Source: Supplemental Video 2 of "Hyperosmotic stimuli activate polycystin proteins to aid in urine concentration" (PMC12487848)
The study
The authors change the osmolality around kidney slices and cultured cells, with or without polycystin-1 or polycystin-2 (PC2), proteins mutated in autosomal dominant polycystic kidney disease. They follow calcium, microtubules and the water channel aquaporin-2.

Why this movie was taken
It compares cytosolic calcium in two kinds of cultured mouse inner medullary collecting duct cells (IMCD3): control (left, "CTL") and CRISPR PC2 knockout (right, "PC2 KO"). The methods give gCaMP6F, brighter when calcium rises, as the cytosolic sensor, imaged by wide-field fluorescence at room temperature. Intensity is shown in false colour, presumably blue low to red high; no colour key is given, nor whether the panels share a scale. Cells are perfused with 300 mOsm solution, then 400 mOsm; a "400 mOsm" label appears on the movie. The printed clock runs from 0.40 to 398.80, probably seconds (unit not printed). A scale bar is drawn, length not given.

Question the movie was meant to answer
What does cytosolic calcium do in control and PC2 knockout cells when the osmolality of the bath is raised?

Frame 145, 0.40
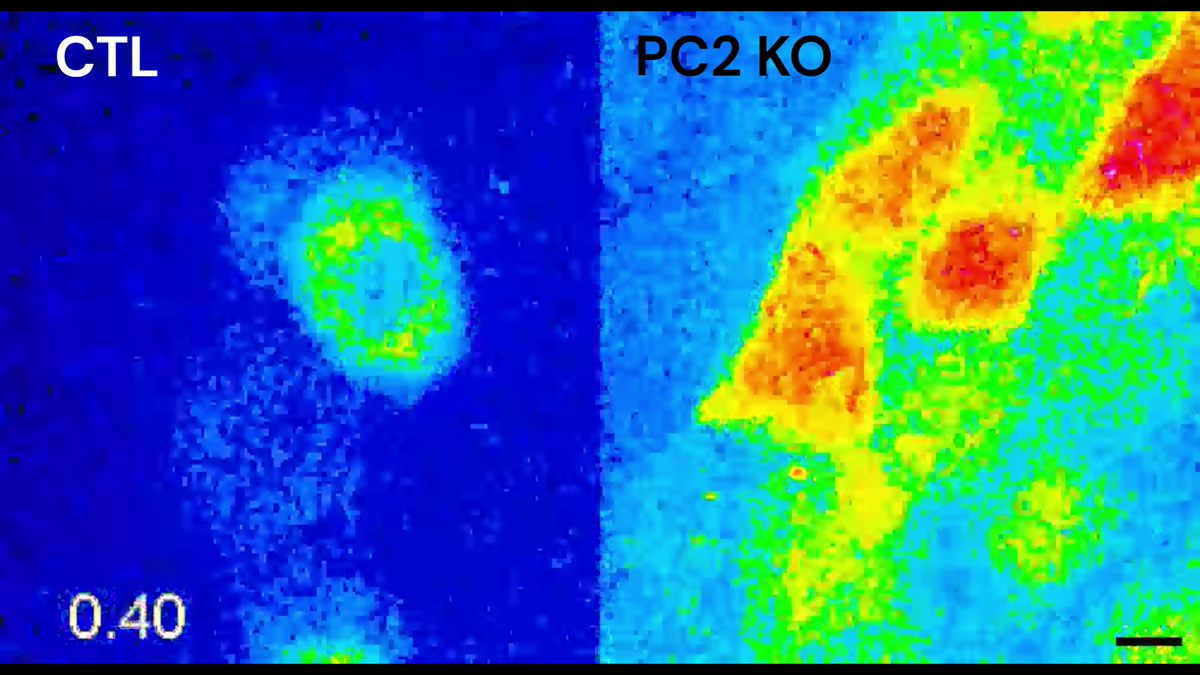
These are mouse inner medullary collecting duct cells, from a nephron segment whose surroundings change in osmolality as the kidney concentrates urine. Pumps in the plasma membrane and endoplasmic reticulum (ER) normally keep their cytosolic calcium near 100 nM, so opening channels to the ER store or the outside can raise it quickly. PC2 is a cation channel known from other work to sit mainly in the ER and primary cilium, often partnered with polycystin-1. Stepping the bath from 300 to 400 mOsm should draw water out of the cells, and the experiment asks whether the calcium response depends on PC2.

The cells are presumably at baseline in 300 mOsm, as no 400 mOsm label is present. One control cell carries clear gCaMP6F signal, strongest in a ring around a dimmer centre, probably cytoplasm around a nucleus that holds less sensor; its neighbours are barely visible. Several adjoining knockout cells are brighter, to differing degrees, with the strongest signal over their thick central bodies. This does not establish higher resting calcium without PC2: sensor expression, cell thickness and display scaling could all differ, and the knockout background is also raised. Each cell's change from its own starting level will be more informative.

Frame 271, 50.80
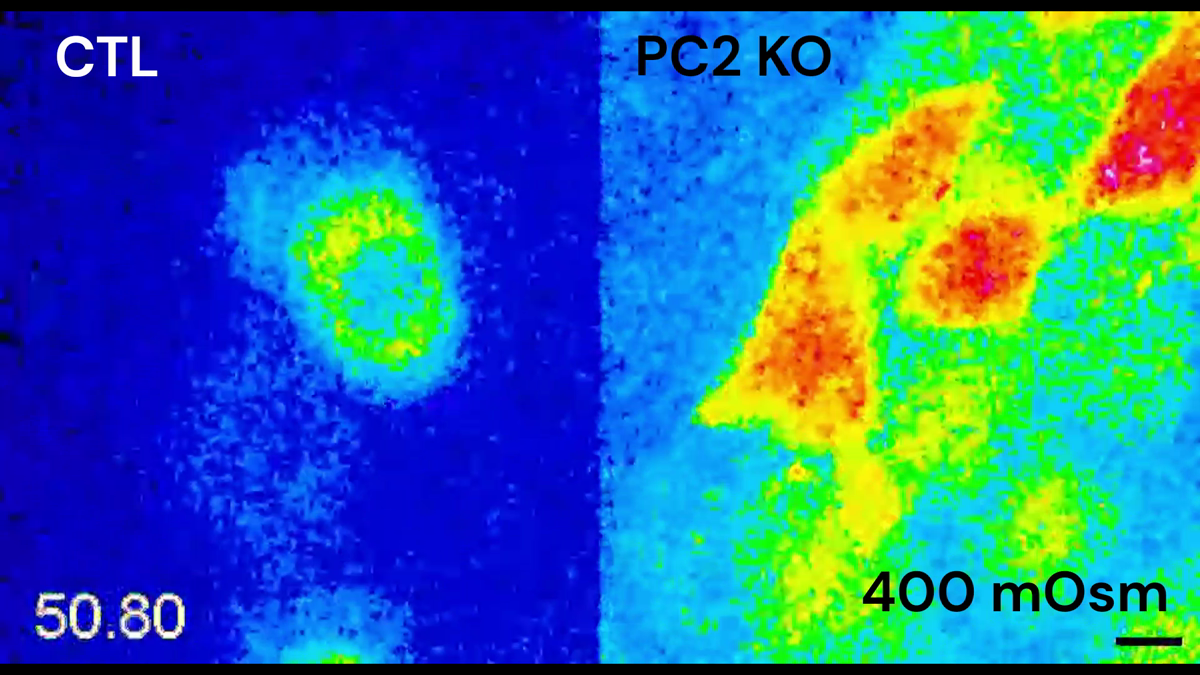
Both cell types hold a nearly steady baseline up to the solution switch, with no calcium response to hyperosmolality yet. The 400 mOsm label appears at about clock 47, only four seconds before this frame, so the new solution may have just begun to arrive and mix around the cells.

Before the label, the bright control cell's gCaMP6F signal strengthens slightly on one side of its perinuclear cytoplasm from about clock 22, stays raised between about 34 and 45, and has partly eased by 50.80; the dim cell against it also brightens a little. Cell-free background does not change, so this is probably a small spontaneous calcium fluctuation, with ER release and pump-driven clearance nearly balanced, though slight movement or a focus shift could look similar. The knockout cells keep their ranking, with only a faint gain in the two brightest.

No cell has visibly shrunk. Water loss should concentrate the sensor as well as calcium, so a later modest brightening accompanied by shrinkage would not by itself prove channel opening.

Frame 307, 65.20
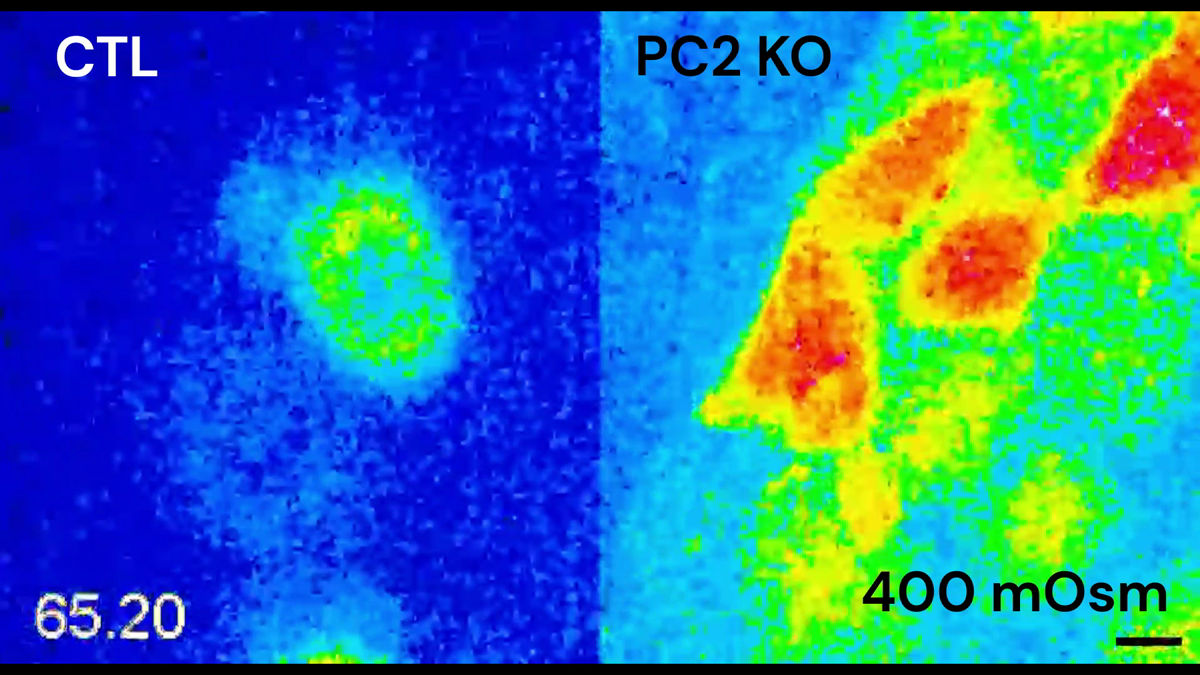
About 18 seconds into the 400 mOsm step, neither cell type has raised its cytosolic calcium; the small gains in both panels are probably imaging effects. In the bright control cell, gCaMP6F signal first eases until about clock 59, extending the earlier decline, then recovers by 65.20, with its dim centre less distinct. The faint neighbours and the cell-free background lift over the same few seconds, so much of this recovery is light or focus affecting the whole field, not a calcium signal in one cell.

The knockout cells all brighten together in a single step at about clock 55.6, and their cell-free background steps up with them. Separate cells and empty background would not change within the same second through calcium, so a change in light or focus is the likely cause. After that step the pointed cell, its upper neighbour and the round cell stay level. Outlines have not moved, so shrinkage is not established either. No PC2-dependent difference is clear yet.

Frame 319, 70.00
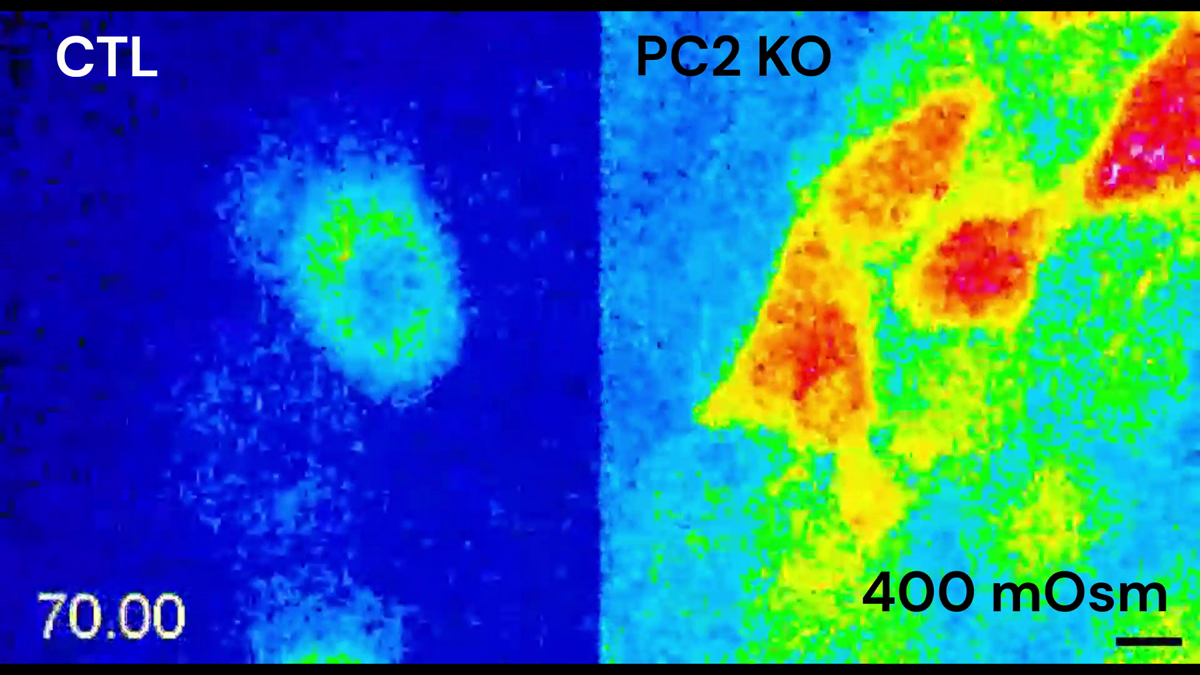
About 23 seconds after the 400 mOsm label appeared, the control cells still show no sustained calcium rise. The bright control cell's gCaMP6F signal begins to fade after about clock 67, making the probable nucleus stand out again within its cytoplasmic ring. Its faint neighbours fade too, and so does the cell-free background, which returns to where it was before the lift at 65.20; much of this is therefore a passing change in light or focus. The bright cell nevertheless ends below its starting level while background does not, so pumps may also be clearing some calcium.

The knockout cells do not respond or diverge. The round cell, the pointed cell and its upper neighbour all hold the levels they reached in the shared step near 55.6, to within small fluctuations. Small changes in how grainy or compact their bright cores look are within what a slow focus drift could produce. Neither genotype has yet turned the osmotic step into a calcium signal.

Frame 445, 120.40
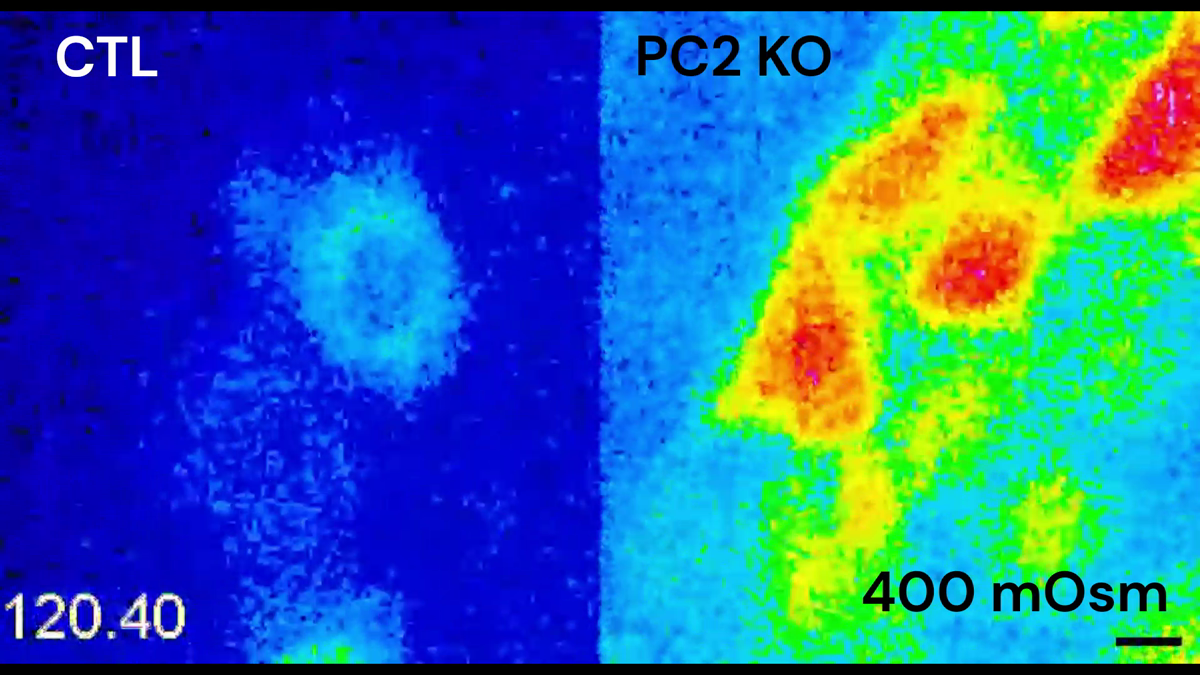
About 73 seconds after the 400 mOsm label appeared, neither cell type has mounted a calcium rise; the bright control cell is instead drifting down. Its gCaMP6F signal falls gradually, mostly in the cytoplasmic ring. Background dips near clock 79 but recovers by about 95 to 104 while this cell keeps fading and its faint lower neighbour holds or brightens slightly, so stray light explains little of the later decline. Calcium entry may be falling below pump-driven clearance, perhaps as membrane tension drops, though photobleaching or a focus change remains possible.

The knockout cells hold their calcium signal nearly constant over the same time. Their edges and fine grain soften, the pointed cell's tip seems to draw in, and a tiny bright speck beneath that cell, visible until about clock 62, is lost from view. Loss of fine detail across several cells at once, with no shift in their positions, is what a slowly drifting focal plane would give, so it cannot be taken as volume loss. No knockout cell follows the bright control cell down, but this fall is not a clear response to the osmotic step either.

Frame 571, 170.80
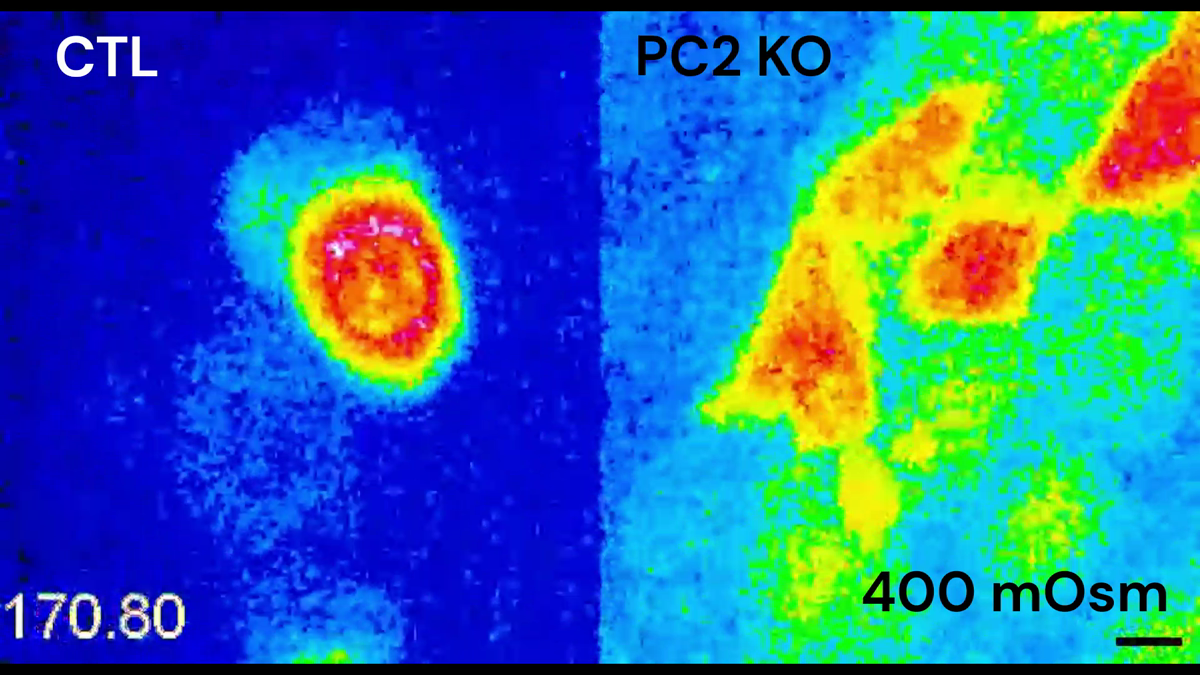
The control cell has now mounted a real calcium response, starting roughly 85 to 90 seconds after the 400 mOsm label appeared. Its gCaMP6F signal starts up between about clock 132 and 137 in the perinuclear cytoplasm, then climbs to 170.80 with only brief hesitations. Background stays nearly flat and the cell's outline barely contracts, so neither stray light nor sensor concentrated by water loss explains so large a gain. A ramp over more than 30 seconds suggests calcium entry or ER release persistently outpacing the pumps, though the source cannot be told here. The adjoining cell rises later, clearly between about 149 and 154, with its own local peak. It may respond independently or receive a signal from its neighbour; the lower control cells hardly change.

No knockout cell shows a comparable rise, although most have room to brighten on this display. That fits a PC2-dependent response, but few cells are visible. All the bright knockout cells dim slightly in one step at about 125, just as the pointed cell's tip and the fine speck beneath it come back into view. That is a refocus, not a calcium fall, and it confirms that the apparent retraction at 120.40 was blur.

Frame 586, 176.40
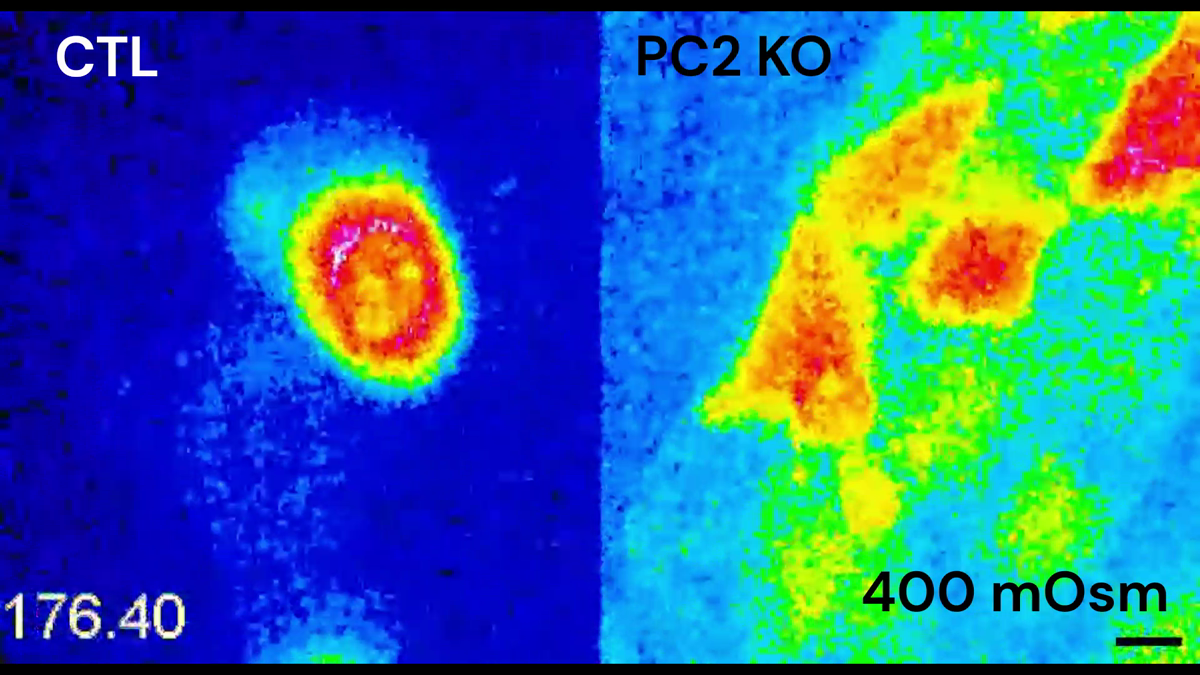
The control cell's calcium rise has stopped climbing and levelled off, so entry or ER release is now probably close to balance with the pumps and exchangers that clear calcium. Its gCaMP6F signal is highest in the perinuclear cytoplasm between about clock 171 and 174, then eases only slightly, while the probable nucleus looks a little dimmer and more distinct within the ring. A calcium-loaded cytoplasm around a nucleus with less sensor would look like this. A plateau rather than a quick collapse suggests a sustained calcium source, though five seconds is too short to tell it from a slow peak.

The adjoining cell's local peak flickers and shrinks, and the lower control cells fade. Because the cell-free background also darkens slightly, a small loss of light or focus could account for much of this easing.

The knockout cells hold their levels apart from small fluctuations, still without a comparable ramp.

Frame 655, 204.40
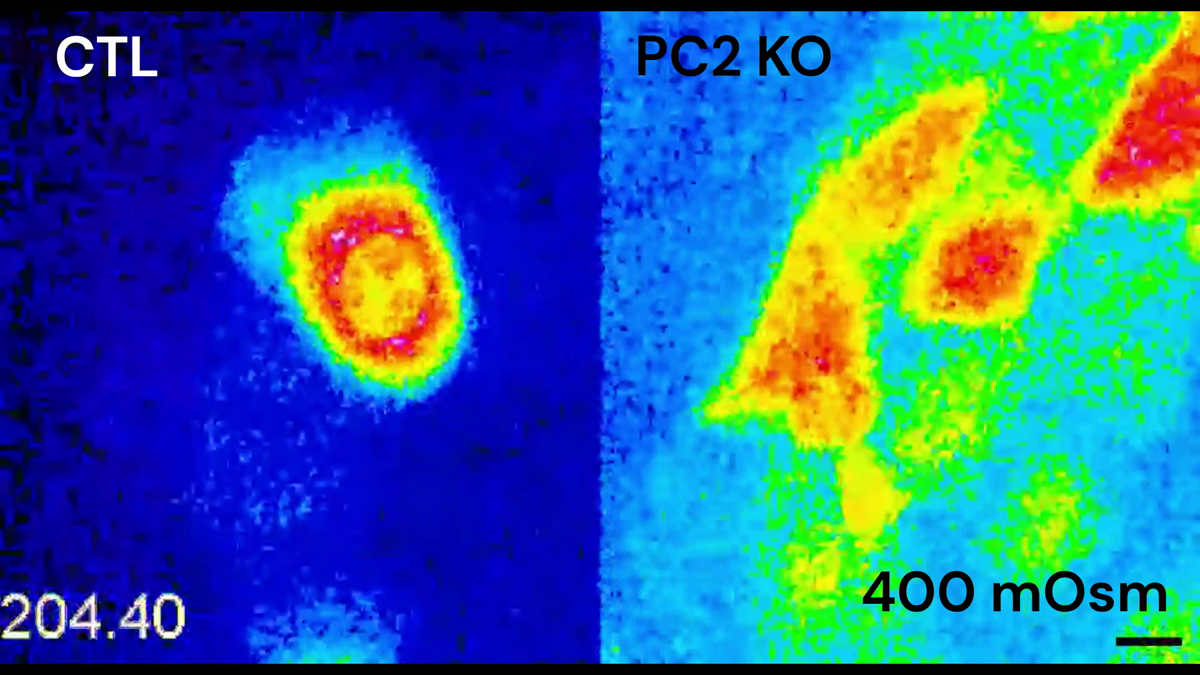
The control cell's calcium surges again, then is quickly cleared, about 140 to 150 seconds after the 400 mOsm label appeared. Its gCaMP6F signal starts up by clock 186, saturates the display across much of the perinuclear cytoplasm at 190.80 and 195.60, and by 204.40 has fallen below where it began. The levelling-off at 176.40 was therefore a pause, not evidence of a lasting plateau. A pulse this brief suggests a burst of ER release or entry, then removal by ER and plasma membrane pumps. ER release that feeds on itself is one guess; in other work extra PC2 prolongs IP3-evoked calcium transients (PMC9399649).

The probable nucleus brightens and dims in step, as calcium diffusing through nuclear pores, or light from cytoplasm above and below, would produce. The adjoining cell peaks at nearly the same time. Glare does not account for this, because cell-free areas equally far from the bright cell do not brighten; the two cells are probably coupled or share a trigger. Background does not rise with the pulse, though slight darkening may exaggerate the final fall.

The knockout cells show only small fluctuations, strengthening the contrast, but in few cells.

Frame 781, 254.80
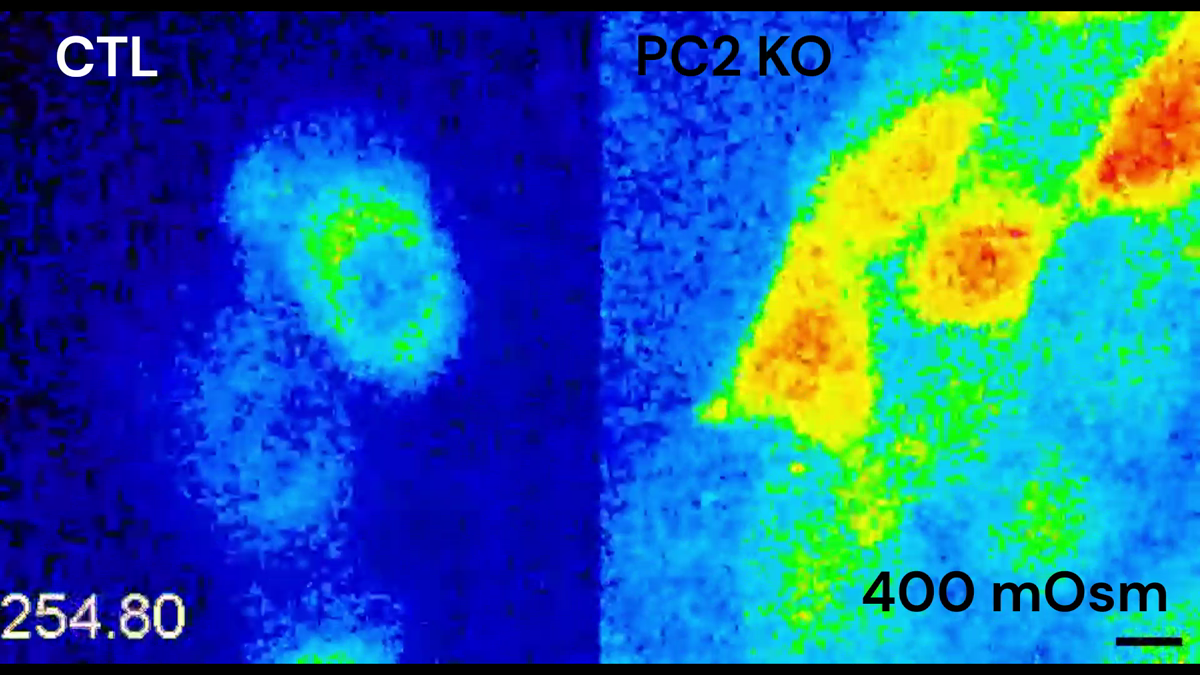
Calcium is being cleared from the bright control cell while its neighbours begin responses of their own. The bright cell's gCaMP6F signal falls slowly until about clock 220, steeply to about 230, and reaches its low near 238, as expected if a source shuts and pumps take over. It then recovers slightly on one side of its perinuclear cytoplasm.

The lower neighbour responds in two stages. Calcium rises at one spot from about 209, peaks there near 215 to 217, spreads only a short way and largely subsides by 228. A second, broader rise then starts at the opposite end, facing the bright cell, covers the cell by about 240, peaks near 245 and is easing by 254.80. The first event looks like local ER release or entry that failed to propagate; the second could be a fresh release or a delayed signal from the bright cell. The adjoining cell fades until about 236, then lights up from a small spot within about two seconds, as regenerative release would. These gains occur as the bright cell dims and background stays low, so glare cannot explain them.

The knockout cells stay level except for abrupt drops shared by all of them, at about 221 and again at 252 to 254, when their background falls too. Changes so simultaneous point to focus or light, not calcium clearance. With several control cells now active, the contrast no longer rests on one cell.

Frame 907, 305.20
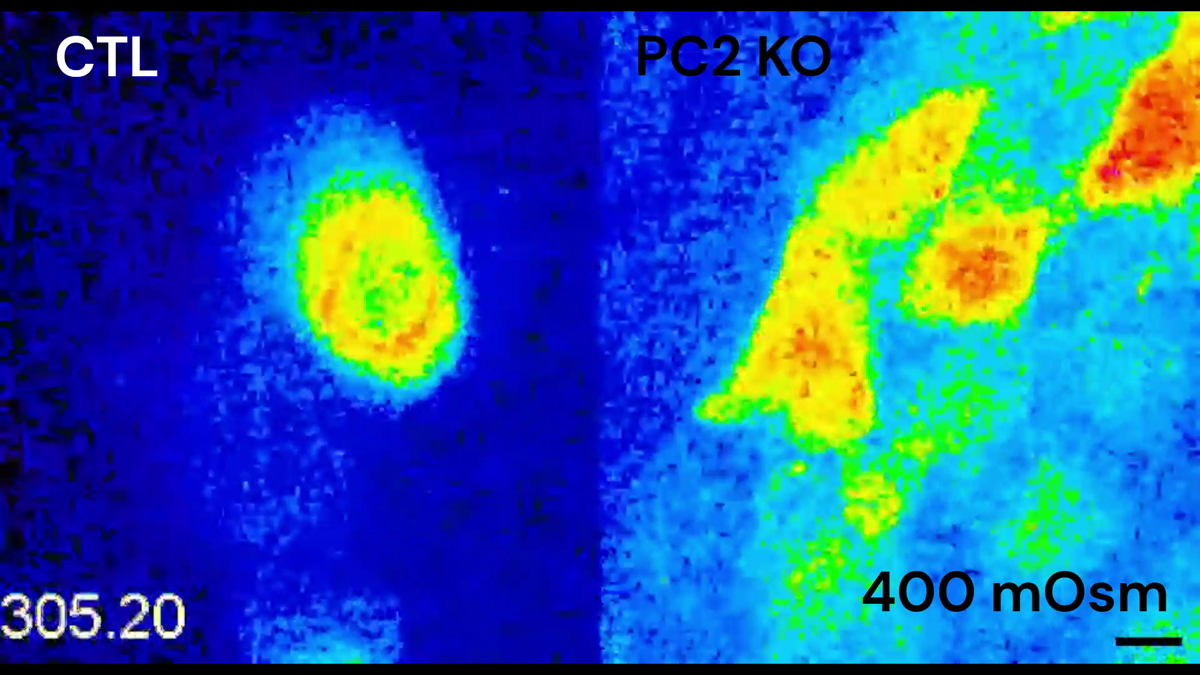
The bright control cell fires a second calcium surge, smaller than the first, starting at one site and spreading. Its gCaMP6F signal edges up until about clock 262, then fades until about 280, so the slight recovery noted at 254.80 did not last. By 288.40 calcium is high in a small patch of perinuclear cytoplasm, on the side facing its dim neighbours. By 296.40 it has risen around the ring and over the probable nucleus, still peaking at the starting site, and by 305.20 it is more even as that site subsides. The probable nucleus lags the ring by about two seconds.

This is how released calcium would recruit further ER release, with diffusion and pumps then evening it out, though local entry could be the trigger. Two surges about 100 seconds apart suggest a slow oscillation, with stores perhaps refilling between them.

The lower neighbour had already faded by 280, so a direct handoff from it seems unlikely. The knockout cells hold nearly steady, and background beside the control cells is stable, so neither light nor focus explains the surge.

